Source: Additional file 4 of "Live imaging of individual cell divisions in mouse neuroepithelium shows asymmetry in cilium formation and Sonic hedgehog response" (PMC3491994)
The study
The authors culture slices of mouse embryo neural tube and use live confocal imaging of fluorescent markers to follow individual neuroepithelial cells, their primary cilia and their response to the signal Sonic hedgehog (Shh).

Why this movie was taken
It is part of setting up a live readout of the Shh response. The tissue is an embryonic day 8.5 neural tube slice from mice carrying an Olig2-eGFP BAC transgene. Green is eGFP driven by the Olig2 promoter, which is Shh-responsive; it fills the cytosol rather than only the nucleus and does not mark cilia. The grey background appears to be transmitted light (not stated). No red lineage label is visible in the supplied frames. Single panel. The methods give a z-stack (up to 25 µm deep, 1.5 µm steps, 40× oil objective) every 10 min; the printed clock runs from 0 to about 3 h 55 min. Scale bar 10 µm. A white arrow, added by the authors, marks cells they followed.

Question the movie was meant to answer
Can individual Olig2-GFP cells be followed live in the neural tube, and how do they behave and how does their green signal change over time?

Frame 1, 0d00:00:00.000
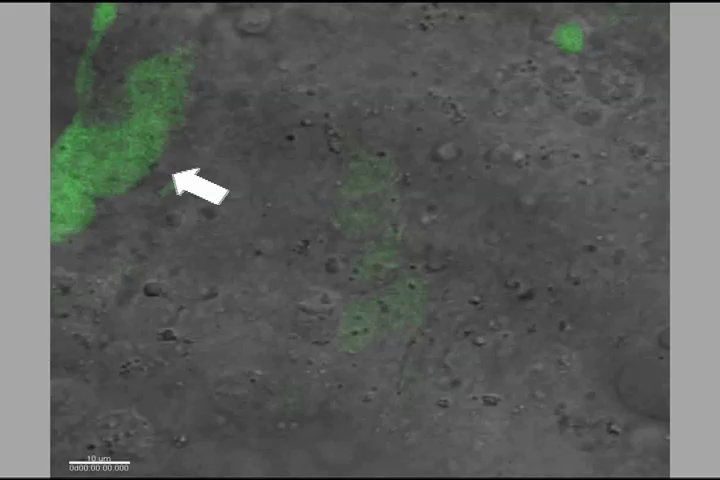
The neural tube at embryonic day 8.5 is a pseudostratified epithelium of dividing progenitors, each normally stretched from the lumen to the basal surface, with its nucleus moving along that length through the cell cycle. Shh from the notochord and floor plate is received through the primary cilium, where relief of Smoothened inhibition changes Gli processing. Intermediate signalling switches on Olig2 in ventral progenitors that will form motor neurons. Here eGFP reports Olig2 promoter activity with a delay, and because eGFP is usually long-lived, brightness reflects accumulated output rather than signalling at this instant. The experiment asks whether single responding cells can be followed as they move, divide or change expression.

At the start, the response is already uneven between cells. A strongly expressing group, probably several touching cells, fills one edge of the field and connects to a thin process, as expected of elongated neuroepithelial cells whose cytosol is filled. A short eGFP-positive fragment lies at the arrow tip, possibly part of another process. A cluster nearby is much dimmer, so its cells may have begun expressing recently, be losing expression, or lie deeper. Surrounding tissue shows little eGFP. An isolated, bright, round profile about 5 µm wide could be a process in cross-section, a rounded cell or a dying fragment.

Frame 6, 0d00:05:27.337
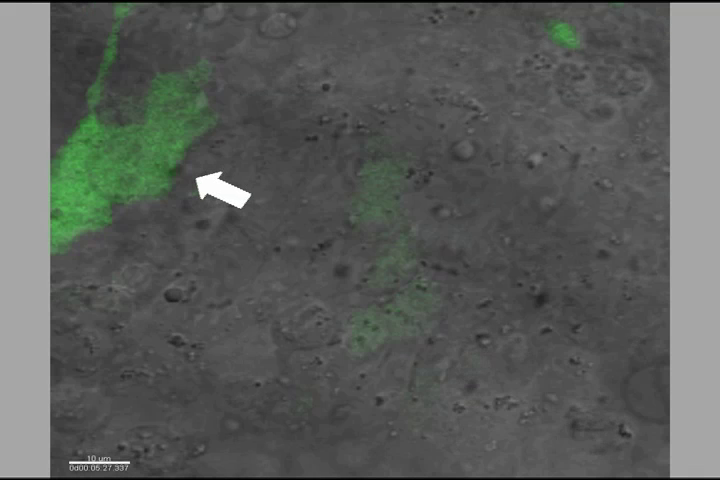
The eGFP-positive cells keep their uneven reporter levels over these five and a half minutes: the large group stays strongly labelled and the nearby cluster stays dim. That fits a stable, long-lived protein, since transcription, translation and chromophore maturation together normally take longer than this, so these frames say nothing about whether Shh signalling has changed.

Most of the displacement belongs to the slice. The unlabelled cells shift by about 3 µm in the same direction as the labelled groups, so this is not migration.

Beyond that shift, the bright group has a broader, more angular upper end, its process looks thinner, and the fragment by the arrow is almost gone. The isolated profile is now oval and has moved a few micrometres relative to surrounding tissue, which favours an oblique process over a static fragment. Progenitors can change shape this quickly, but the unlabelled cells also look different, so a small focus shift could explain much of this.

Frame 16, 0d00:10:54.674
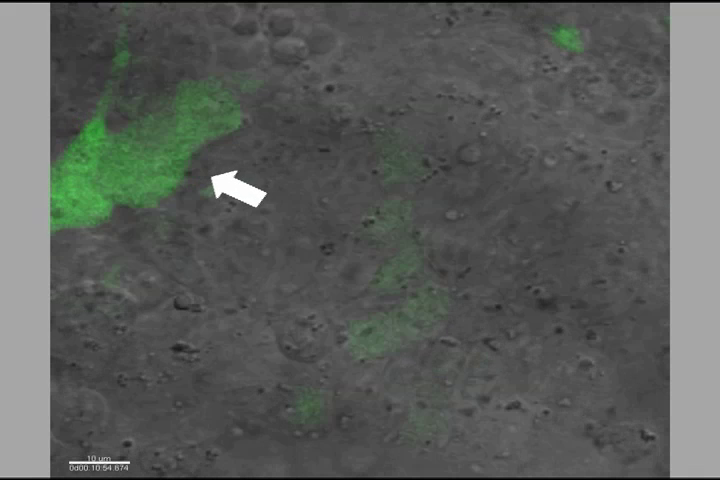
The strongest responders now resolve into at least two neighbouring cells with different reporter loads: a brighter one tapering into the thin process, and a dimmer one beside it with a broad, smooth lobe. Touching cells can differ in accumulated eGFP through unequal Shh exposure, timing of Olig2 activation or cell-cycle history; these frames cannot say which.

The dimmer cell's lobe reaches about 5 µm further out, while the group's lower border lies about 4 µm higher, against a local tissue drift of roughly 2 µm. Cytoplasm or a nucleus may be moving along the cell axis, but the process has also faded and different unlabelled round cells have come into view, so a change of depth is at least as likely. Depth probably also explains faint eGFP-positive patches outside the dim cluster, since new transcription and eGFP maturation would normally take longer.

The arrow had partly covered the fragment at its tip, so its earlier apparent loss is not evidence of retraction.

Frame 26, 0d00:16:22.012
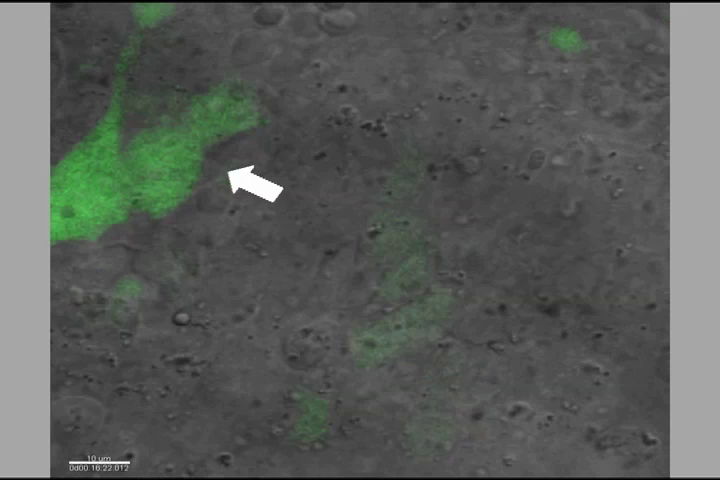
The two strongest responders now separate clearly, which confirms they are neighbouring cells that can be followed individually. The brighter one has the flask shape expected of a neuroepithelial progenitor: a broad body narrows into a process that reaches another eGFP-positive swelling, possibly a second cell body. Its partner, previously a continuous broad strip, now has a rounded body joined by a waist to a narrower outer lobe, as if cytoplasm or the nucleus had shifted along the cell. A round body could also precede mitosis, but no chromosomes or division are visible.

The partner's body also looks brighter, too quickly for new eGFP synthesis to be the likely cause. The upper dim cells fade while other weak patches sharpen, and the unlabelled cells change too, so a different optical depth probably contributes to both the shapes and the brightness. The fragment by the arrow is now absent even where uncovered; being thin, it may simply have left this plane. Changed Shh signalling cannot be inferred.

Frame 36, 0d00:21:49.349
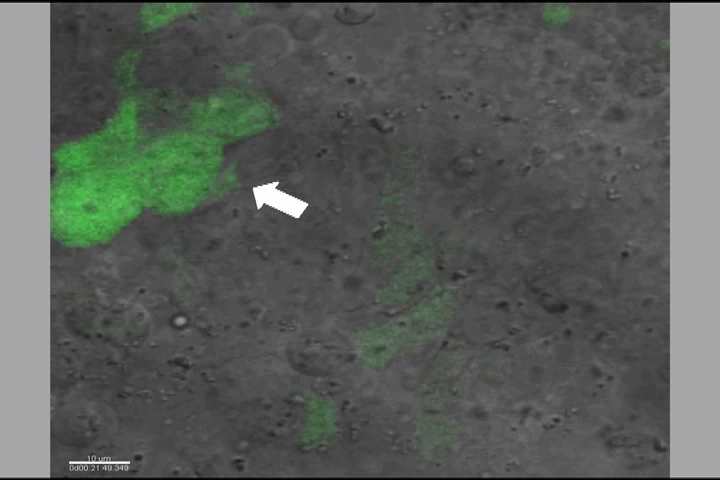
The two strong responders keep their identities while their outlines change together: the brighter cell now has a rounded lower border, and its partner is broader, so the boundary between them is less distinct. A small eGFP-free spot inside the brighter cell, possibly a vacuole, persists and moves about 3.5 µm toward its partner, whereas the dim cluster shifts by only about 1 µm. Local tissue deformation or cell movement could explain this. Rounding might precede mitosis, but no division is visible.

The brighter cell's process now appears as separate pieces and a new shoulder emerges beside its base. A bending process and overlapping cell crossing this plane explain this better than severing. The isolated profile moves about 4 µm against the nearby drift, again favouring an oblique process.

A narrow eGFP-positive spur now flanks the partner near the arrow. I earlier called the fragment there absent, but a faint patch was partly hidden by the arrow; the spur may be that structure returning to focus.

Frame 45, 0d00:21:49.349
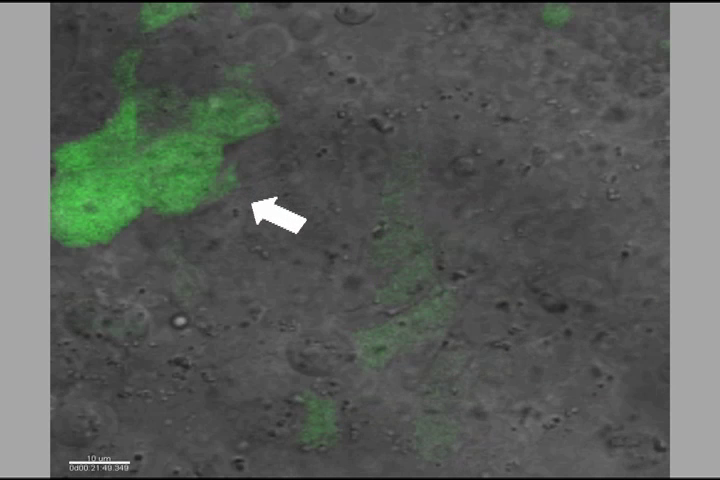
The cells have not changed, because no biological time has passed: the clock still reads 21 min 49 s, and this is the same image of the tissue held on screen. The two strong responders, the eGFP-free spot in the brighter one, the segmented process and the dim cluster keep identical outlines and reporter levels. Nothing further can be inferred about Shh response, cell movement or approaching division.

Only the authors' arrow has moved, by roughly 2–3 µm along the partner cell's flank. This uncovers tissue just beyond the narrow spur, where no eGFP is visible. In this plane, therefore, the spur ends close to the partner's body rather than continuing beneath the arrow's former position. It could be a short protrusion, or the visible part of a thin process that leaves the plane; one time point cannot separate these.

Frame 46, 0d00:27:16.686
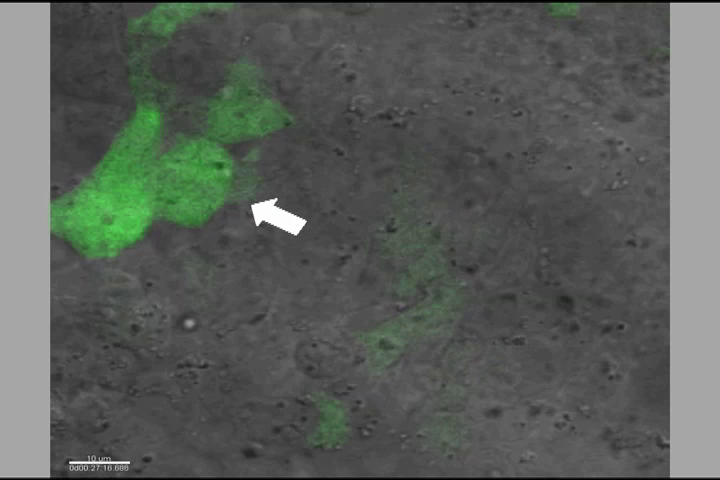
The strong responders now resolve as separate elongated or rounded cells, and the outer lobe I assigned to the partner looks more like a third cell. It has become a tapered body with its own extension, touches the partner only at a narrow corner, and carries less eGFP. Division is a weaker explanation for this pair, since daughters should inherit similar reporter concentrations and no chromosomes or cleavage furrow can be identified.

The brighter cell has a thick stalk rising from its body, and its process again links to the upper eGFP-positive swelling, which supports bending through the plane over severing. Its eGFP-free spot moves about 3.5 µm, against roughly 1.5 µm for surrounding tissue, so the cell or its contents probably shift too. The partner is rounder, about 13–15 µm across, which could reflect a nucleus moving through it, early mitotic rounding or a new optical section.

The spur is now a faint patch largely detached from the partner, probably another cell's process. Since the start, the brighter cell and its partner have each gained about half in eGFP signal, while the third cell has gained less and the dim cluster nothing. Maturing reporter could contribute, but two neighbours rising in step while they move through the field fit a change of depth as well, so altered Olig2 promoter activity is not shown.

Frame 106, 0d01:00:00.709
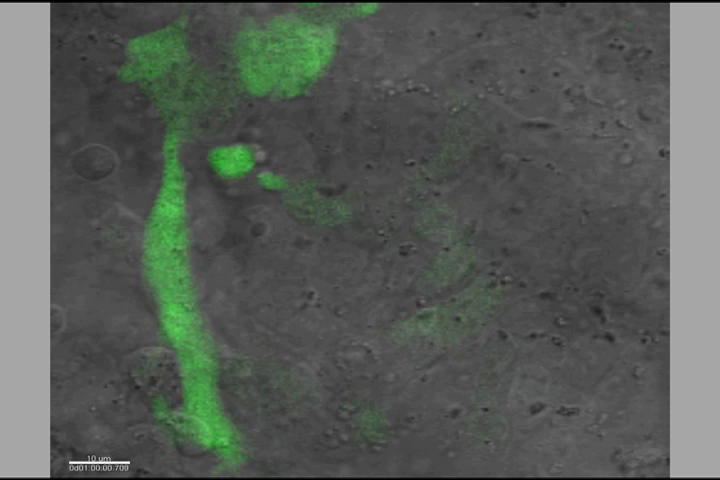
The partner probably divides at the start of this interval. It was a round body about 13 µm across at 27 min; one time step later, two compact bodies about 10 and 9 µm across lie side by side in its place, with eGFP levels within a few per cent of each other and close to the partner's. Rounding is known in neuroepithelial M phase (PMC6633395), and a shared volume with equal reporter inheritance is what mitosis predicts. An eGFP-poor bar across one body could be chromosomes or a re-forming nucleus, but neither is labelled, so overlapping cells are not excluded. By 38 min one presumed daughter blends with the third cell; the other lies against the brighter progenitor as a side arm that shrinks and is gone by 54 min, so neither can be traced far.

The brighter progenitor changes from a broad flask into a spindle at least 55 µm long, while its body narrows from about 17 to 7–8 µm. Cytoplasm flowing lengthwise, or a nucleus moving along the cell, could produce this. The lower process first appears partly as separate pieces that later join, so an existing process entering this plane probably accounts for some of the apparent growth.

The third cell, or the daughter against it, then extends a bulbous projection, followed by a separate 7-µm round profile and smaller bead. These could be a beaded process leaving the plane, or shed or dying fragments. The dim cluster remains weak, and no clear change in Olig2 promoter activity follows.

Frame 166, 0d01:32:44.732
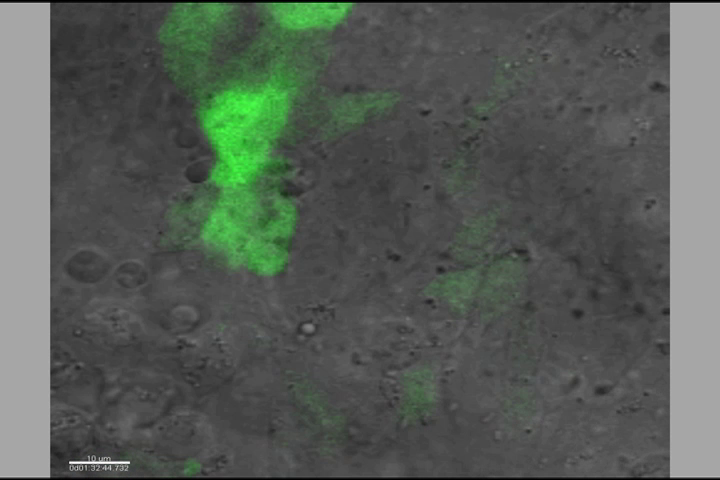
The spindle I followed as one bright progenitor probably includes two cells lying end to end. Its eGFP is roughly even along its length until about 1 h 05 min; then the upper part brightens while the lower end does not, and by 1 h 27 min a sharp step divides a bright upper body from a dimmer lower limb. Cytosolic eGFP should even out within one cell, so a lasting step favours a membrane between two cells, although a limb tilting out of focus could mimic it. The apparent shortening, from about 55 to 17 µm long and up to about 15 µm wide, therefore largely marks where the brighter cell ends. The lower process thins to a thread and is lost from view by 1 h 22 min, through retraction or a change of plane.

I suggested the round profile and bead might be separate fragments; they join into one body, which becomes a 14-µm crescent, rounds up with vesicle-like edges, then turns lobed against the spindle. It could be a motile cell or a blebbing, dying one. This body and the dimmer limb probably form the lower half of the final hourglass together, so the waist is better read as a contact between cells than as cytokinesis.

The upper body's eGFP signal rises by about half over the interval, beginning while it is still elongated, so compaction alone does not explain it. A brighter cell moving into this plane or overlapping the first could; new reporter in a single spindle should have raised both ends. The dim cluster gains little, so changed Olig2 promoter activity remains unproven.

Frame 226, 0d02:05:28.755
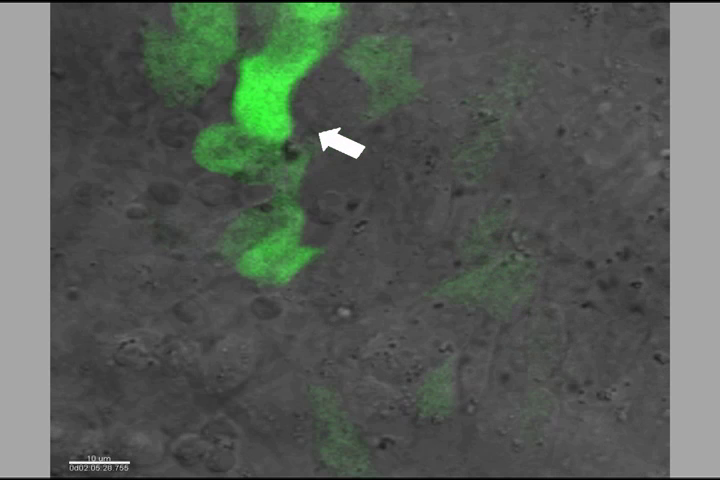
The dimmer limb below the bright progenitor behaves like a separate cell with its own process. From 1 h 38 to 1 h 54 min, eGFP falls by about two-fifths to a half within roughly 5 µm of the progenitor's end and stays fairly even below that, which open cytoplasm should not allow. The limb starts as a stout strand about 6 µm wide, then thins to a 3–4 µm neck above a swelling, as if its cytoplasm or nucleus had shifted away from the progenitor. Within the last five minutes the progenitor's end becomes blunt, and the swelling remains linked only through dim material; the two cells may be parting, or the neck may be leaving the plane. A dimmer oval cell lies beside the swelling. Unequal eGFP and the lack of visible chromosomes make cytokinesis unlikely.

The lobed cell separates from this limb and moves roughly 15 µm to the progenitor's flank by 1 h 49 min, then seems to meet the weaker neighbour through an arm. Its coherent, rapid displacement favours a motile cell over a dying one, though its dark vacuole-like spots leave stress possible. It then vanishes from that flank while a rounded profile appears opposite; their identity is uncertain.

The progenitor's eGFP now approaches the top of the display range, so any further rise would be hidden. The dim cluster stays weak, giving no clear change in Olig2 promoter output.

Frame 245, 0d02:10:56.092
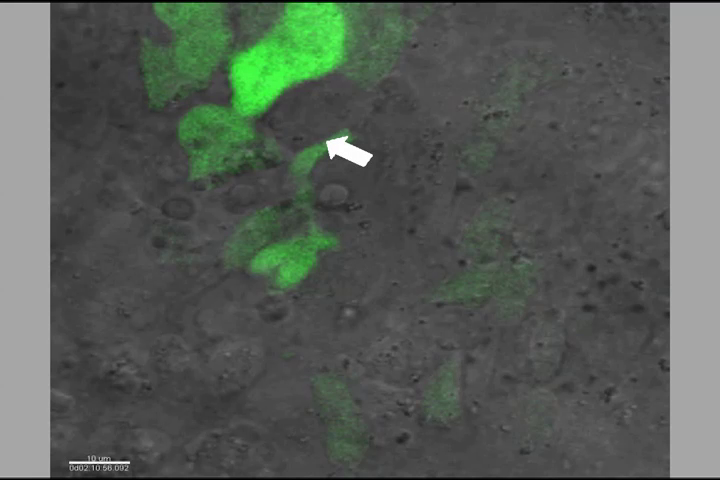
The bright progenitor and the lower cells now stand clearly apart. In one time step the progenitor's blunt end becomes a tapered tip about 4 µm higher, while its body widens and tilts, as if cytoplasm had been drawn back into it. The dim material that linked it to the lower swelling is replaced by a curved process, 3–4 µm wide, that rises from the lower cells and bends aside, leaving an eGFP-free gap of roughly 10 µm. This supports the swelling being another cell whose process had touched the progenitor, although a severed process remains possible.

The lower body also gains a notch. That could be lobing or overlapping cells, and without visible chromosomes it is not evidence of division. The rounded profile beside the progenitor expands into a ragged-edged body about 13 µm wide, probably a distinct cell coming further into this plane, since unlabelled round cells also sharpen. Reporter differences persist, with no clear change in Olig2 promoter output.

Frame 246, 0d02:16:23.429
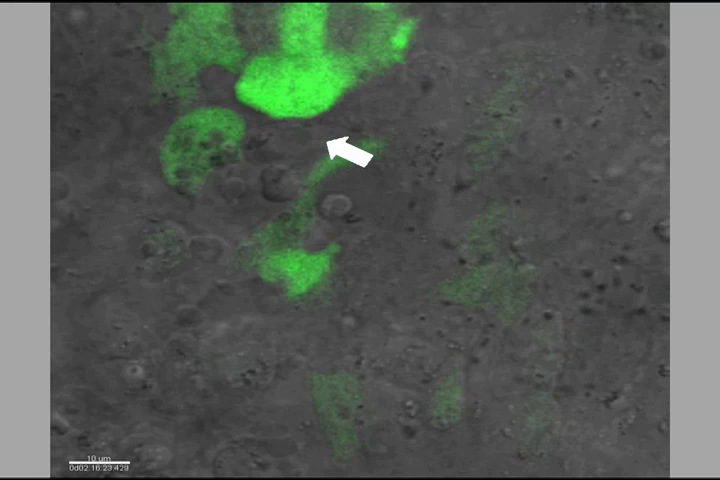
The bright progenitor regains a flask shape within one time step: its tilted, tapered end becomes a smooth, blunt body about 19 µm wide beneath a stalk about 8 µm wide. Cytoplasm, or a nucleus moving along the cell, could fill this end. Rounding before mitosis is less likely while the thick stalk remains, though overlap with the neighbour may exaggerate the width.

The ragged cell separates from the progenitor and rounds into a crescent riddled with eGFP-free holes, up to 2–3 µm across. These resemble vacuoles, as in the earlier lobed cell, so it may be that cell again; stress, early death or engulfed material could produce them.

Below, the curved process straightens and now runs smoothly into the dimmer cell, making that its likely owner. The brighter cell's notch closes, further weakening division, and its side arm narrows to a small knob. Unlabelled cells also change outline, so depth contributes. The dim cluster stays weak, giving no sign of altered Olig2 promoter output.

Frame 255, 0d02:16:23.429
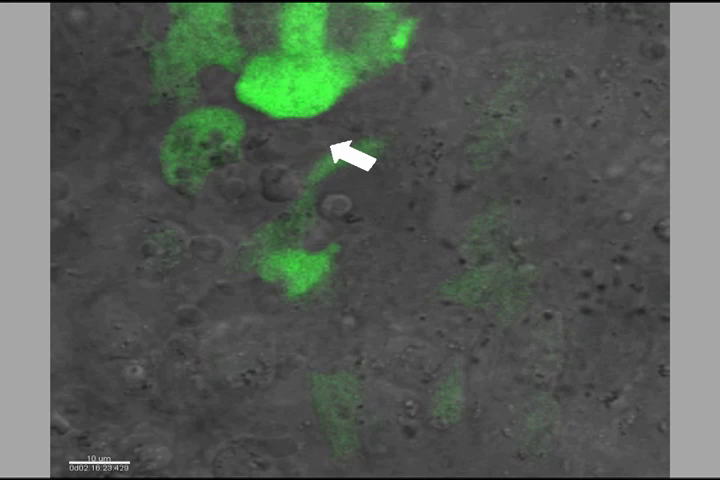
The cells have not changed, because no biological time has passed: the clock still reads 2 h 16 min 23 s and the same image of the tissue is held. The flask-shaped progenitor, the hole-riddled crescent cell, the two lower cells and the dim cluster keep their outlines and reporter levels, so there is no new evidence about Shh response, division or whether the crescent cell is dying.

Only the authors' arrow shifts, by under 1 µm, exposing slightly more of the dimmer lower cell's process. Its eGFP can be seen on both sides of the arrow, so it is probably one continuous process, bending aside and fading roughly 18 µm from the cell body rather than heading into the bright progenitor. This modestly supports a separate cell owning it, although a former connection, or one outside this plane, cannot be excluded.

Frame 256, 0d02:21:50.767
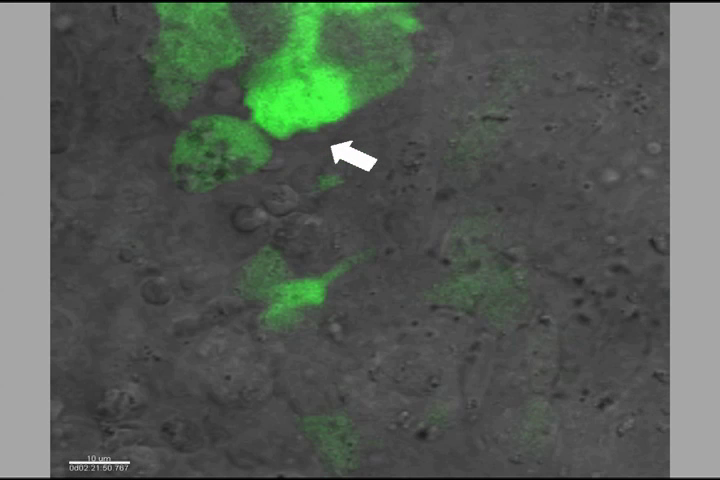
The two lower cells rearrange their processes in opposite ways. The dimmer one loses its long process and becomes a compact wedge, while an isolated eGFP-positive piece about 4 µm long remains near the former path. Retraction that leaves a fragment, or a process dipping out of the plane, could do this. Its brighter neighbour's knob gives way to a tapering extension about 2 µm wide and 10 µm long. Outgrowth at roughly 2 µm per minute is plausible for a thin protrusion, but an existing process tilting into view is equally possible because the unlabelled cells also change.

The bright progenitor's body advances about 3–4 µm, its stalk narrows and its smooth end becomes ragged, as if cytoplasm or the nucleus had shifted further into the body. The hole-riddled cell fills out from a crescent to an oval and meets the progenitor. Its holes persist without obvious fragmentation, which slightly weakens imminent death but leaves stress or engulfed material possible. Reporter differences persist, so Olig2 promoter output shows no clear change.

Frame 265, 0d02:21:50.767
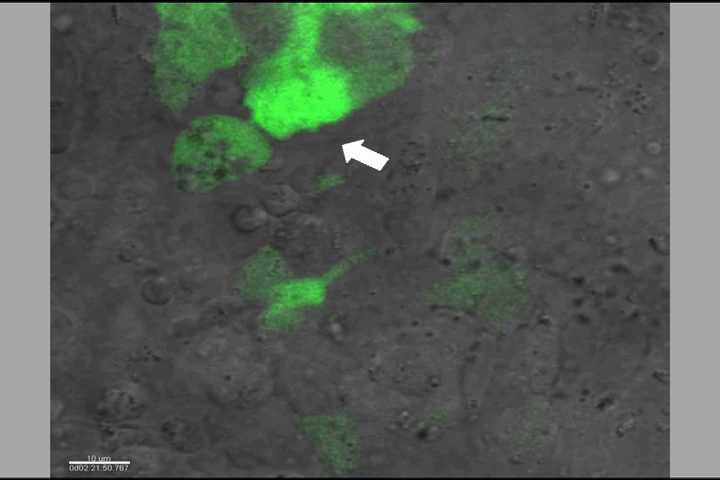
The cells have not changed, because no biological time has passed: the clock still reads 2 h 21 min 50 s and the same image of the tissue is held. The flask-shaped progenitor, the hole-riddled oval cell, the two lower cells and the dim cluster keep their outlines and reporter levels, so nothing new can be said about Shh response, division or cell health.

Only the authors' arrow moves, by about 2 µm, uncovering tissue just below the progenitor's ragged end. No eGFP is visible there, so the progenitor shows no process reaching toward the isolated eGFP-positive piece in the exposed part of this plane. That piece has a faint, thin tail on the side facing away from the progenitor, roughly toward the dimmer lower cell. This slightly favours a remnant, or a still-connected part, of that cell's process, but a link above or below this plane remains possible.

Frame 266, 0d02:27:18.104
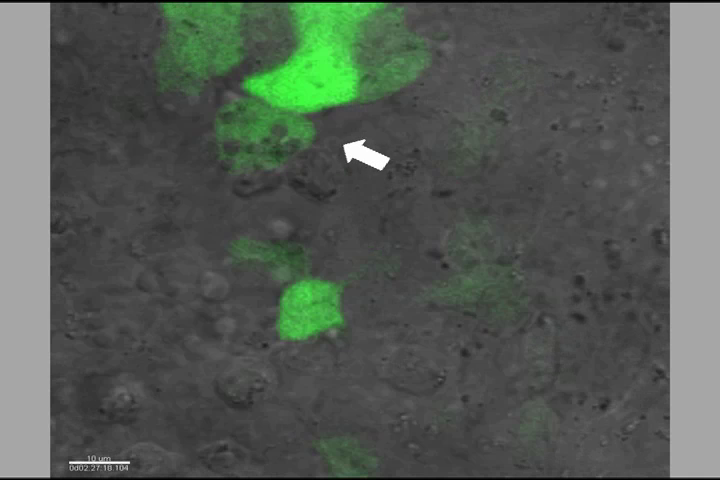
The hole-riddled cell slides beneath the bright progenitor, moving about 7–8 µm in one time step and occupying part of the space its end has vacated. The dim cluster shifts only about 1 µm, so this is not slice drift. The cell keeps its size and oval-to-angular outline with distinct round holes, which favours a coherent, motile, vacuole-laden cell over a disintegrating one, though the progenitor could also be dragging it.

The progenitor reverses its last advance: its ragged end withdraws about 4–5 µm and becomes smooth, while its stalk broadens to roughly 10 µm and one flank is drawn to a point. Cytoplasm or the nucleus probably moves back into the stalk.

Below, the brighter cell compacts into a roughly 10-µm block. Its extension leaves a faint trace on the same path, favouring a tilt out of focus over full retraction and weakening my outgrowth reading. The isolated piece disappears and unlabelled cells change, so depth contributes. Neither division nor altered Olig2 promoter output is evident.

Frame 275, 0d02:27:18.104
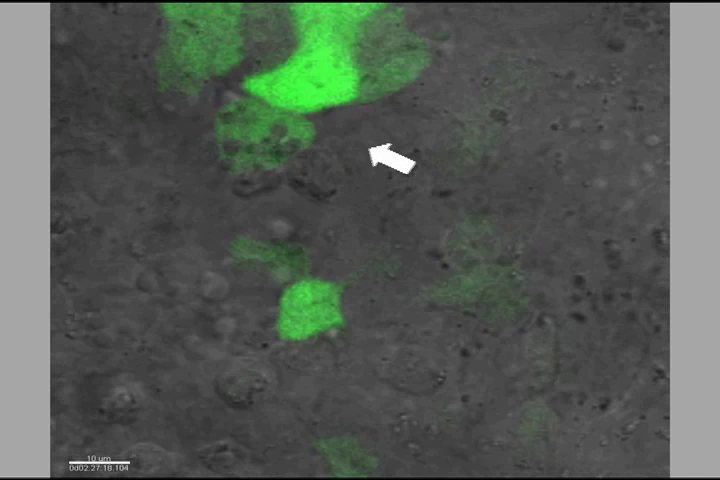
The cells have not changed, because no biological time has passed: the clock still reads 2 h 27 min 18 s and the same image of the tissue is held. The bright progenitor, the hole-riddled cell beneath it, the two lower cells and the dim cluster keep their outlines and reporter levels, so there is no new evidence about Shh response, division or cell health.

Only the authors' arrow moves, by about 4 µm away from the hole-riddled cell. The tissue it uncovers shows no eGFP, so in this plane neither that cell nor the progenitor has a labelled process hidden there. Where these two cells touch, eGFP drops abruptly from one to the other. Freely diffusing cytosolic eGFP would even out across an open cytoplasmic bridge, so they are probably separate cells in contact. Whether the progenitor drags its neighbour or the neighbour crawls remains unresolved.

